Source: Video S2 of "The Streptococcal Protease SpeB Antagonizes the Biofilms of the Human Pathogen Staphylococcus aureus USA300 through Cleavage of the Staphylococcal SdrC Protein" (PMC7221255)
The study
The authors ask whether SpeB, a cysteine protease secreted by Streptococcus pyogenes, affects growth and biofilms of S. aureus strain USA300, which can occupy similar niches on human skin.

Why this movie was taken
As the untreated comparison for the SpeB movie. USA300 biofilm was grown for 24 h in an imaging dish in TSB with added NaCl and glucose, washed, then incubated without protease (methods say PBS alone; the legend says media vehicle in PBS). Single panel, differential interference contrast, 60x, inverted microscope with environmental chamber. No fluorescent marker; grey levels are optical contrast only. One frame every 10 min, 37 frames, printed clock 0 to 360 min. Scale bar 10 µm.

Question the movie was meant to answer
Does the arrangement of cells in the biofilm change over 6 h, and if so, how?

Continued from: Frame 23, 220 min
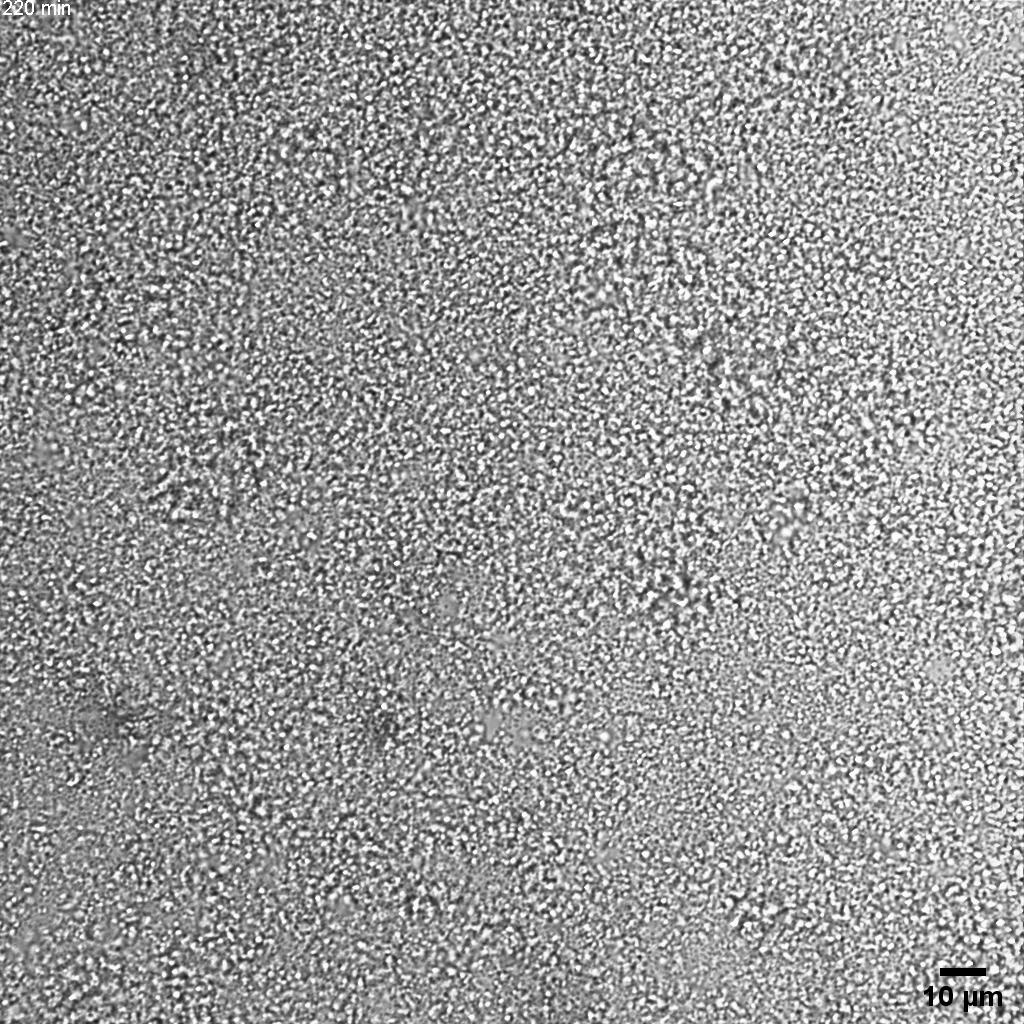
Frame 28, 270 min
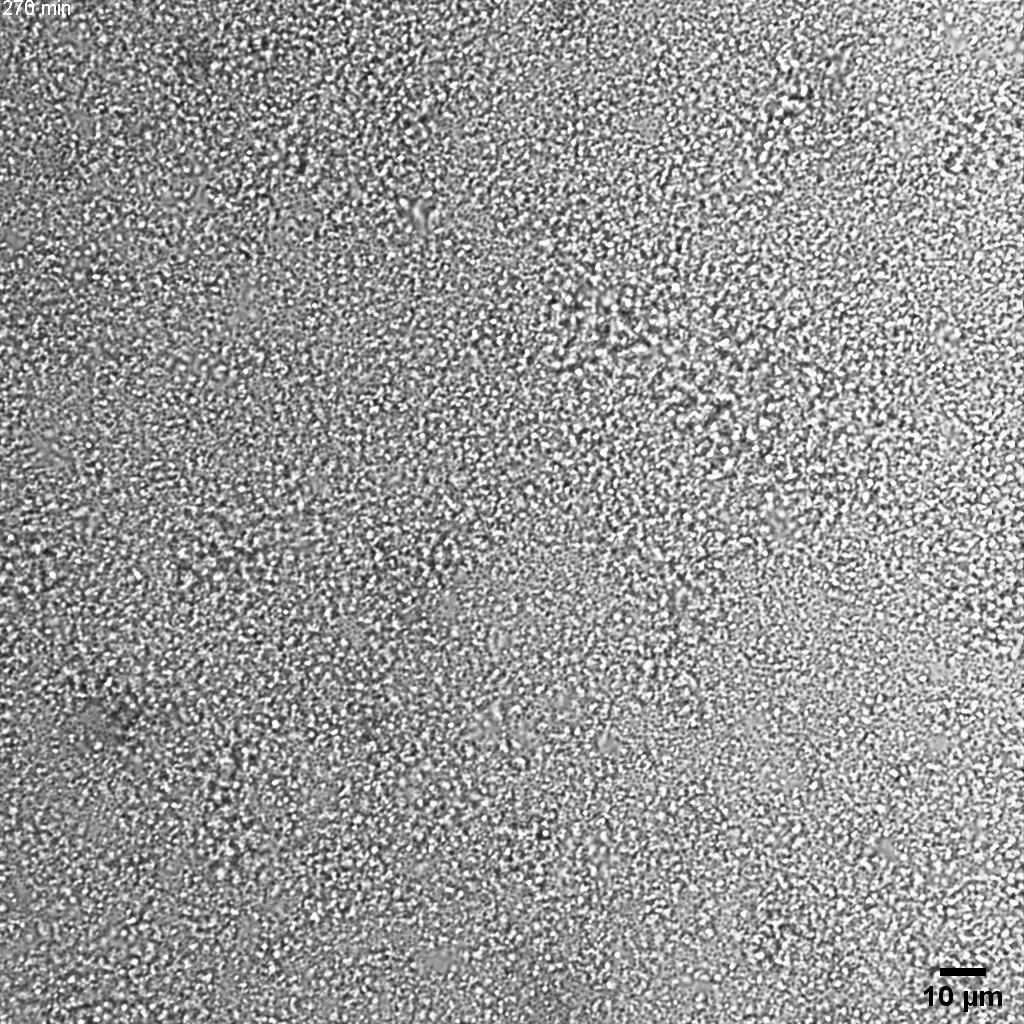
The mounds of the biofilm keep moving and breaking up over a carpet that stays attached. The central mound slides about 15 µm down and toward the left by 230 min, then loses its shape by 240 min. Coarse groups reappear near its site at 250 min, then mostly fade into finer carpet by 270 min. The upper-right band creeps on throughout, about 10 to 15 µm toward the bottom of the field and slightly left, with blocks of its cells moving 1 to 3 µm in 10 minutes. The upper mound left of centre moves farther, nearly 20 µm.

These differing speeds argue against stage drift, and the clearings at the left edge and right of centre again hold their places. Probably, loosely joined upper cells are carried by weak flow, then spread or restick, while matrix holds the basal layer. Upper cells must also bind one another well enough for a mound to travel before it breaks up. Away from the mounds, much of the lower right is now a flatter, finer carpet.

A small clearing low in the field sharpens while one below centre turns hazy, and cells partly cover the one above centre, so exchange continues without evident dispersal or measurable growth.

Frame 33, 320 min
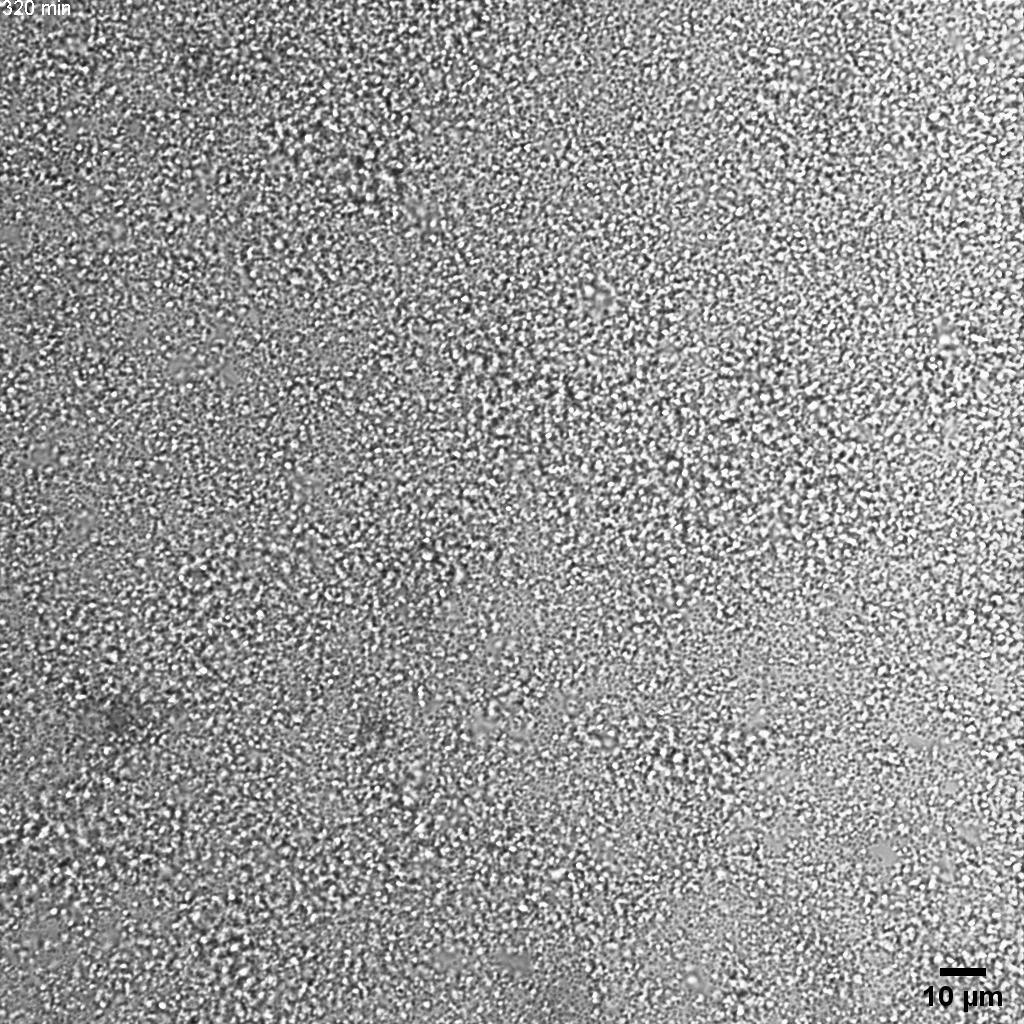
The biofilm's mounds creep on in the same general direction while its basal carpet stays attached. Cells of the broad upper-right band move about 15 µm toward the bottom of the field, mostly by 310 min, and spread into a wider patch. A coarse group in the lower left appears to travel farther, probably more than 20 µm. The group below and right of centre changes little until 310 min, then a compact clump stands about 20 µm lower at 320 min, by displacement or by regrouping.

The clearings at the left edge and low on the right stay put, which again argues against stage drift. The shared direction suggests a weak, lasting force, perhaps convection or a slight tilt, acting on poorly bound upper cells.

Small gaps become clearer low in the field and at left, so the carpet is not simply filling in. Local thinning or a small focal change could expose them; widespread dispersal is still not evident.

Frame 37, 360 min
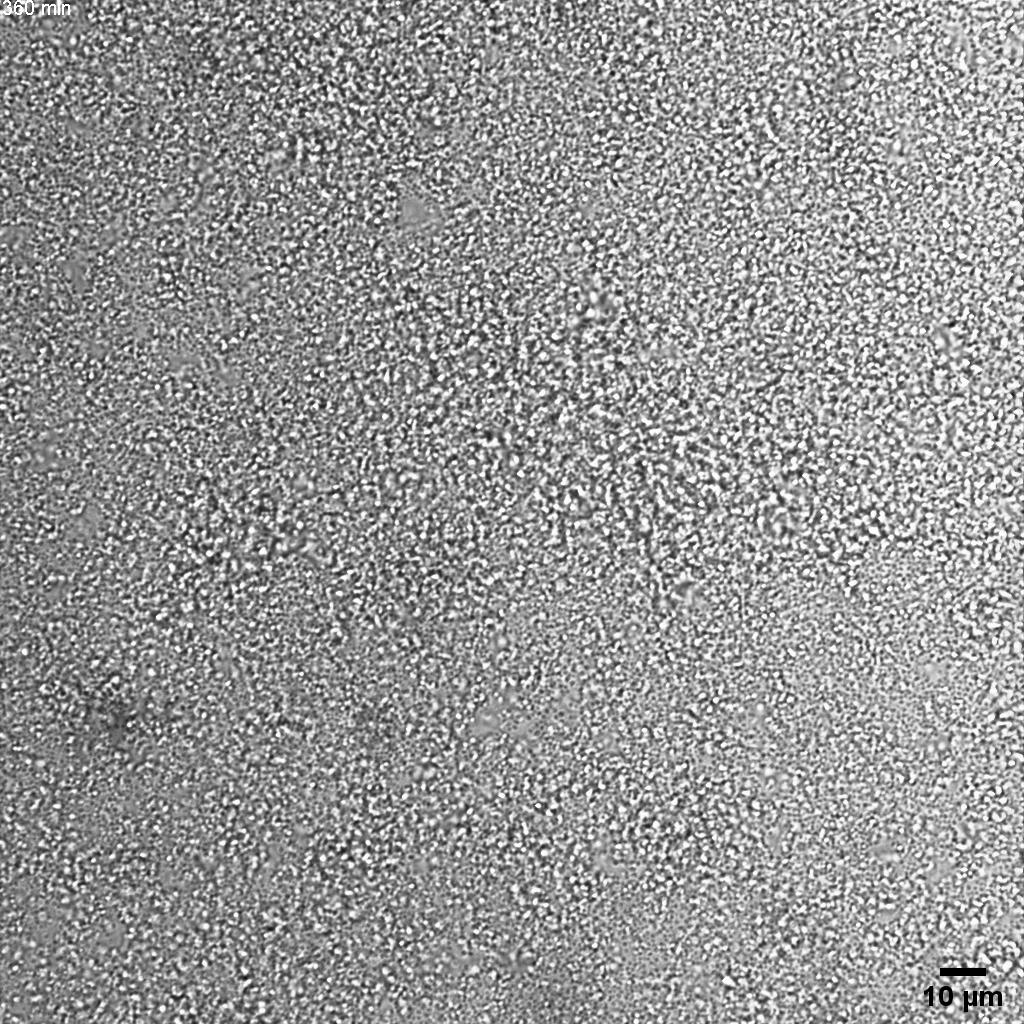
The biofilm ends its six hours still attached and nearly continuous, with loosely held cells still moving over its basal carpet. The clump below and right of centre moves roughly 10 to 15 µm toward the bottom of the field by about 350 min, spreading as it goes. The coarse group at lower left fades within 20 minutes, and the upper clump left of centre softens by 360 min, while the broad upper-right band persists.

A coarse group left of centre stands out most clearly at 360 min, about 10 µm above where an earlier one lay at 320 min, so the shared downward creep does not explain every change. Probably, cells also regroup by collision and adhesion, or new clumps drift in. The flat carpet meanwhile keeps its cell pattern at least as well as before, so the basal layer remains anchored.

A clearing above centre sharpens as those low in the field become hazy, without changing place. Overall, the arrangement changes locally, with no evident widespread dispersal; growth, viability and matrix turnover remain unresolved. If this is the protease-free control, local movement alone would not demonstrate SpeB action.

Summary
*S. aureus* cocci cannot swim or crawl, so this 24-hour biofilm changes shape through loosely held cells moving over a better-anchored layer, probably held by unseen matrix and surface adhesins. At 0 min it was a carpet with coarse mounds and small clearings. By 10–20 min cells were entering and leaving clearings whose sites stayed fixed. From about 30 to 120 min the mounds lost relief and roughly three quarters of the remaining open area filled, consistent with stacked cells slumping and resettling, though focus may exaggerate the flattening. Relief then levelled off, and mounds looked distinct again at 170 min, probably partly through focus. Mounds crept toward the bottom of the field almost throughout: one compact clump moved about 20 µm relative to the carpet between 0 and 170 min. From 190 min more mounds joined in, shifting 10–20 µm at different speeds, some dispersing. Carpet cells between them kept their pattern. By 360 min the biofilm was still attached, with broad coarse patches and a clearing above centre reopened where one lay at 0 min. Weak flow is a likely driver. Growth, viability and matrix turnover could not be followed.

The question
Yes, the arrangement changes, but locally. Mounds soften and most early clearings fill by about 120 min; afterwards mounds slide, break up and reform while the carpet remains nearly continuous. Widespread dispersal or progressive aggregation is not evident. The supplement describes Video S2 as biofilm with media vehicle, and the companion movie behaves very differently: it loses its large mounds within about 20 min and ends with sparse cells and flat, apparently bare dish over nearly a fifth of the field, against well under 1% here. That contrast fits this being the control, though one field each cannot show how variable the background is. How cells move is answered only partly: ten-minute intervals, one focal plane and uneven focus prevent tracking of most cells or separation of settling, division and flow.

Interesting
1. Clearings recur at fixed sites. The one above centre is open at 0 min, hazy at 150 min, covered at 270 min, and sharp again at 360 min. Cells may pass over patches where the basal layer does not attach. Confidence is high for the fixed sites, moderate for the explanation; focus could contribute. Time-lapse z-stacks with labelled cells and a surface-protein stain would test it.

2. Mounds slide over a fixed carpet, sometimes as blocks of cells moving 1–3 µm in 10 minutes, suggesting that cohesion among upper cells exceeds their grip on the layer below. Confidence is high for relative movement, low for the mechanism. Tracking sparse fluorescent cells under controlled flow or tilt, with and without DNase or protease, would test it.

3. Cover becomes more continuous after washing, and no general detachment follows within 6 h. In flow-cell biofilms of other strains, removing glucose triggered agr-dependent detachment, and added agr signal peptide caused sloughing over 1–2 days (PMC2329812), so six hours may be too short to see it. Resettling could explain the filling, as could residual division. Confidence is high for the filling, low for the cause. Growth-arrested biofilms, or a dilution dye that halves at each division, would separate these.

